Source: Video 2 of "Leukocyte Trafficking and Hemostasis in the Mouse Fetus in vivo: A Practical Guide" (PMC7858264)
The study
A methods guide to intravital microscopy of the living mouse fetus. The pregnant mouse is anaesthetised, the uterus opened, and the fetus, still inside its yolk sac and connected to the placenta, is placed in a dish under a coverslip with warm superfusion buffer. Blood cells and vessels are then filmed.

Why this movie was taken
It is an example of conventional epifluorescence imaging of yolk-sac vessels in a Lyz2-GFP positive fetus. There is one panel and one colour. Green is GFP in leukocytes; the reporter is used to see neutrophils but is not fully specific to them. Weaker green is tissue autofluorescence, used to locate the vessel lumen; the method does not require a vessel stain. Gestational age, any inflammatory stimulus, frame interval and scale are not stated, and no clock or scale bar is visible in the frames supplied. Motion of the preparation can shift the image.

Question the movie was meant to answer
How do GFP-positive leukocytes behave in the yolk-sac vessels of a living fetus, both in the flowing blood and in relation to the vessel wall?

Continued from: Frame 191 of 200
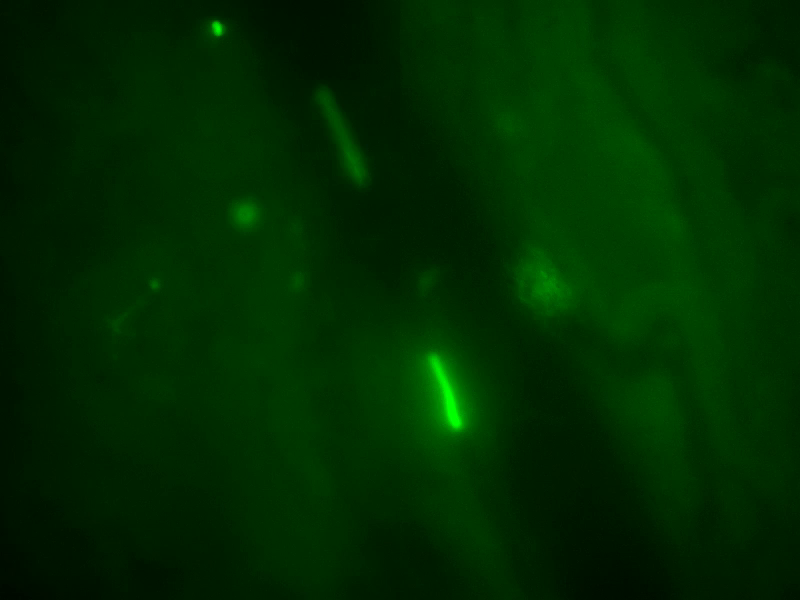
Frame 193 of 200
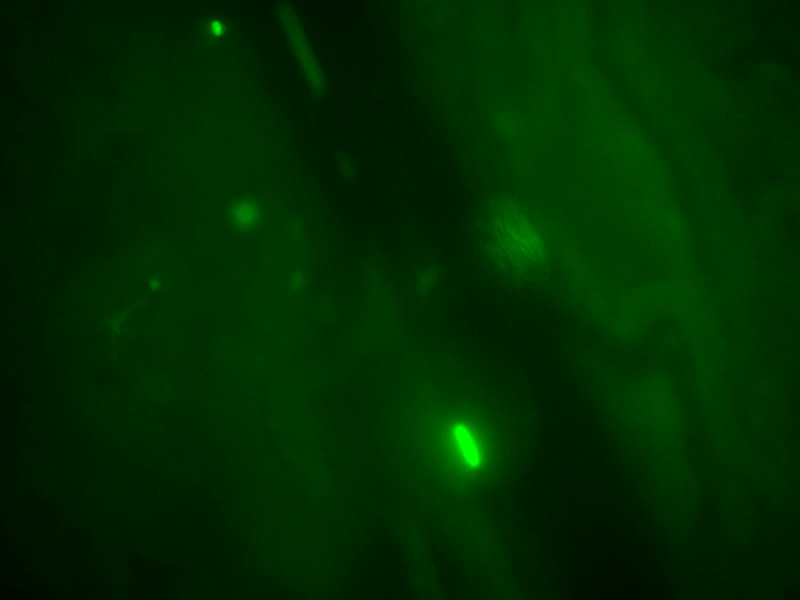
The bright leukocyte is braking as it continues against the trunk's flow, through the vessel that probably overlies the tissue wedge. Its new streak starts where the last one ended but is only about 60% as long, and it is broader and more evenly bright, as expected when a cell spends longer over each point. The dim trunk cell keeps a similar pace, its streak continuing from the last until it reaches the edge of the field, so a general fall in flow is unlikely. Widening or branching of the small vessel, a squeeze at a narrowing, or brief wall contact could slow the bright cell, but it has not arrested.

The right-branch leukocyte reaches the trunk margin, moving roughly half as far as the dim cell. Its glow now carries fine stripes along the flow, which supports red cells streaming above it.

A faint streak in the left-hand branch probably marks another deep leukocyte. The faint spot left along the dim cell's path is probably an unmasked fixed patch rather than new adhesion, and the fixed cells hold.

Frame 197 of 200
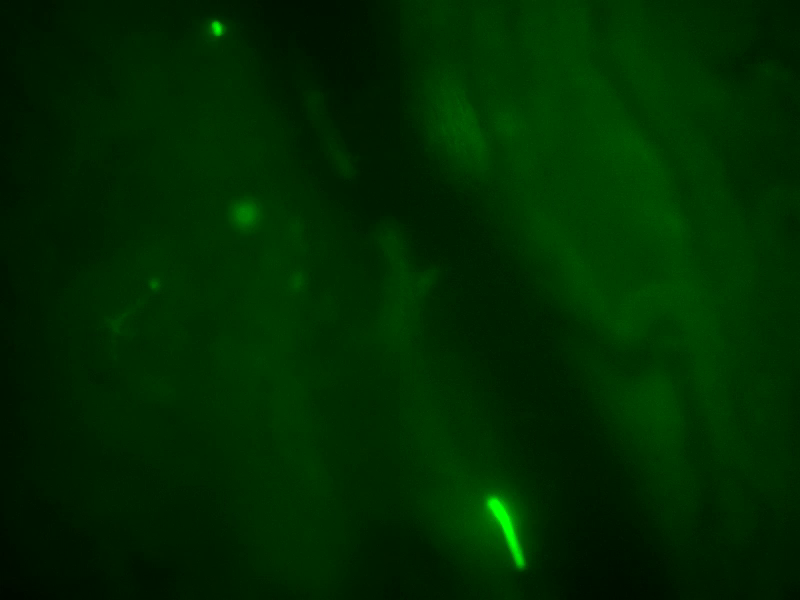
The bright leukocyte's braking was another temporary slowdown, not capture. It keeps its slow pace for one more step against the trunk's flow, then its streak lengthens by roughly three-quarters and tapers toward the leading end, as expected if it speeds up and spreads its light over more distance. Trunk cells change pace little, so the cause is probably local: a narrower segment, an added inflow, or release from a squeeze or weak wall contact.

A deep leukocyte emerges from the faint glow near the confluence and travels downstream as two end-to-end streaks. A second broad, dim streak behind it is probably the left-branch cell entering the trunk; its apparent fork is overlap with a fixed patch. The right-branch leukocyte slips along the opposite lumen margin slightly faster than before, its glow elongating and dimming beneath axial red-cell stripes. That is unhindered passage near the margin, though its depth is unknown. The fixed cells hold, and no travelling cell arrests.

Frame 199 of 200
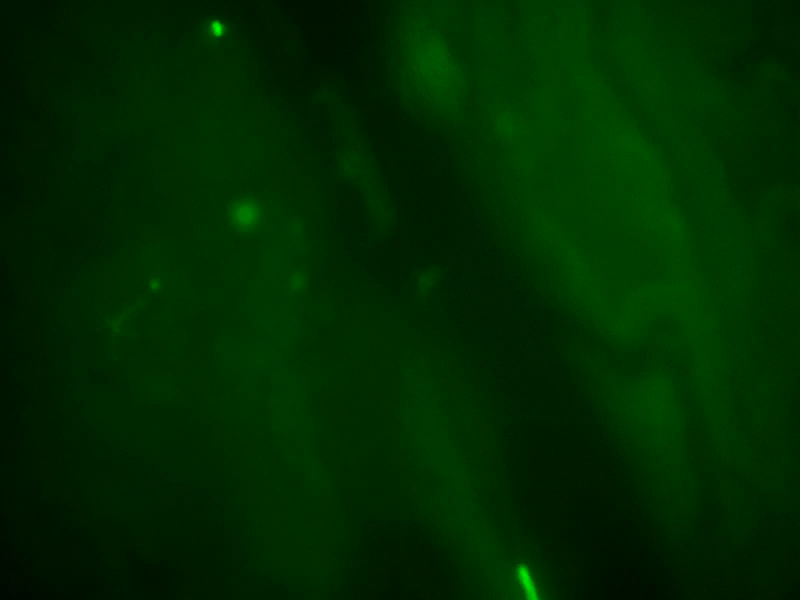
The circulation carries its remaining leukocytes past the wall without capturing one. The bright cell keeps moving against the trunk's flow beside the tissue wedge: its streak begins where the last ended and runs out of the field, so its release from braking held, though the cut-off streak cannot show its speed.

The broad, dim leukocyte from the left-hand branch now runs down the trunk, its streak continuing from the last and lengthening by about a third. The side prong stays behind as a faint patch, confirming that the fork was overlap with a fixed structure. The deep cell ahead of it survives only as a very faint streak near the downstream end of view, so it is leaving at depth rather than being retained.

The right-branch leukocyte advances along the opposite margin at about half the broad cell's pace, consistent with slower near-wall blood or weak contact.

The fixed cells hold. Across the movie, intermittent slowing makes brief rolling plausible, but no travelling cell is seen to arrest; stationary cells were there already or emerged with focus or unmasking.

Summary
Two branches of a yolk-sac vessel join in a wide trunk, probably a venous confluence, where flowing blood carries Lyz2-GFP leukocytes past the endothelium. The frame interval is unknown and each exposure is shown in two successive frames, so pace is given per exposure.

Free cells streak about four to eight cell diameters per exposure from frame 1 onward, while others travel more slowly. A dim luminal cell (frames 1–33) advances unevenly at roughly a tenth of the fastest free-cell speed, and by frame 51 a small tributary has delivered another cell to the trunk margin. From frames 85 to 135 one leukocyte slows, speeds up, nearly pauses and leaves. Local drag near the wall, or brief selectin bonds, probably slow such cells.

Small vessels beside the trunk carry leukocytes too. Twice, a cell emerges from under one flank, rounds the same bend, crosses the lumen and runs against trunk flow (frames 133–147 and 183–199), probably in an overlapping vessel. Another slow cell beside the right-hand branch brakes, then joins the trunk margin and is carried downstream (frames 135–179). Stationary cells beside the trunk hold their places throughout.

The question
Partly answered. In flowing blood, most GFP-positive leukocytes travel singly at very different speeds, from free streaking to slow creeping, and enter from both branches and a tributary (left branch at frames 27–35 and 179–199; right branch at 77–105 and 133–155; tributary by frame 51). At the wall, brief rolling is plausible for the dim luminal cell and the stop-start cell: each changes pace while another trunk cell keeps running, so general flow is an unlikely cause. Contact is never resolved, and shifts in depth could explain the slowing. No travelling cell is seen to arrest or cross the wall. Stationary cells, such as the round one beside the lumen, were present from the start or emerged with focus. This fits reports that neutrophil rolling and adhesion in mouse yolk-sac vessels are strongly reduced early in gestation and increase with age [PMC5078115], but a few cells and no stated age or stimulus cannot establish it.

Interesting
First, two leukocytes follow one path against trunk flow, about 50 frames apart, suggesting a small vessel crossing over the large one. The remodelled yolk sac has arteries, veins and capillary beds [PMC4138559], so a capillary or an arterial branch is possible. I am confident of the separate vessel, but not of its type or exact depth. A plasma dye with confocal stacks would trace it.

Second, one leukocyte slows repeatedly without stopping (frames 85–135), once to about a third of a cell diameter per exposure, while other trunk cells keep moving. This could be bonds forming and breaking, or shifts in depth. My confidence in bonding is low to moderate. Tracking cells against red-cell velocity, before and after P-selectin blockade, would separate the two.

Third, a fixed labelled cell with a thin process and faint fixed patches over the lumen (clearest from frame 97) may be tissue or perivascular macrophages rather than adherent neutrophils. I am moderately confident for the cell with the process and unsure about the patches. Macrophage and neutrophil markers (F4/80, Ly6G), an endothelial stain and non-GFP littermates would identify them and exclude autofluorescence.

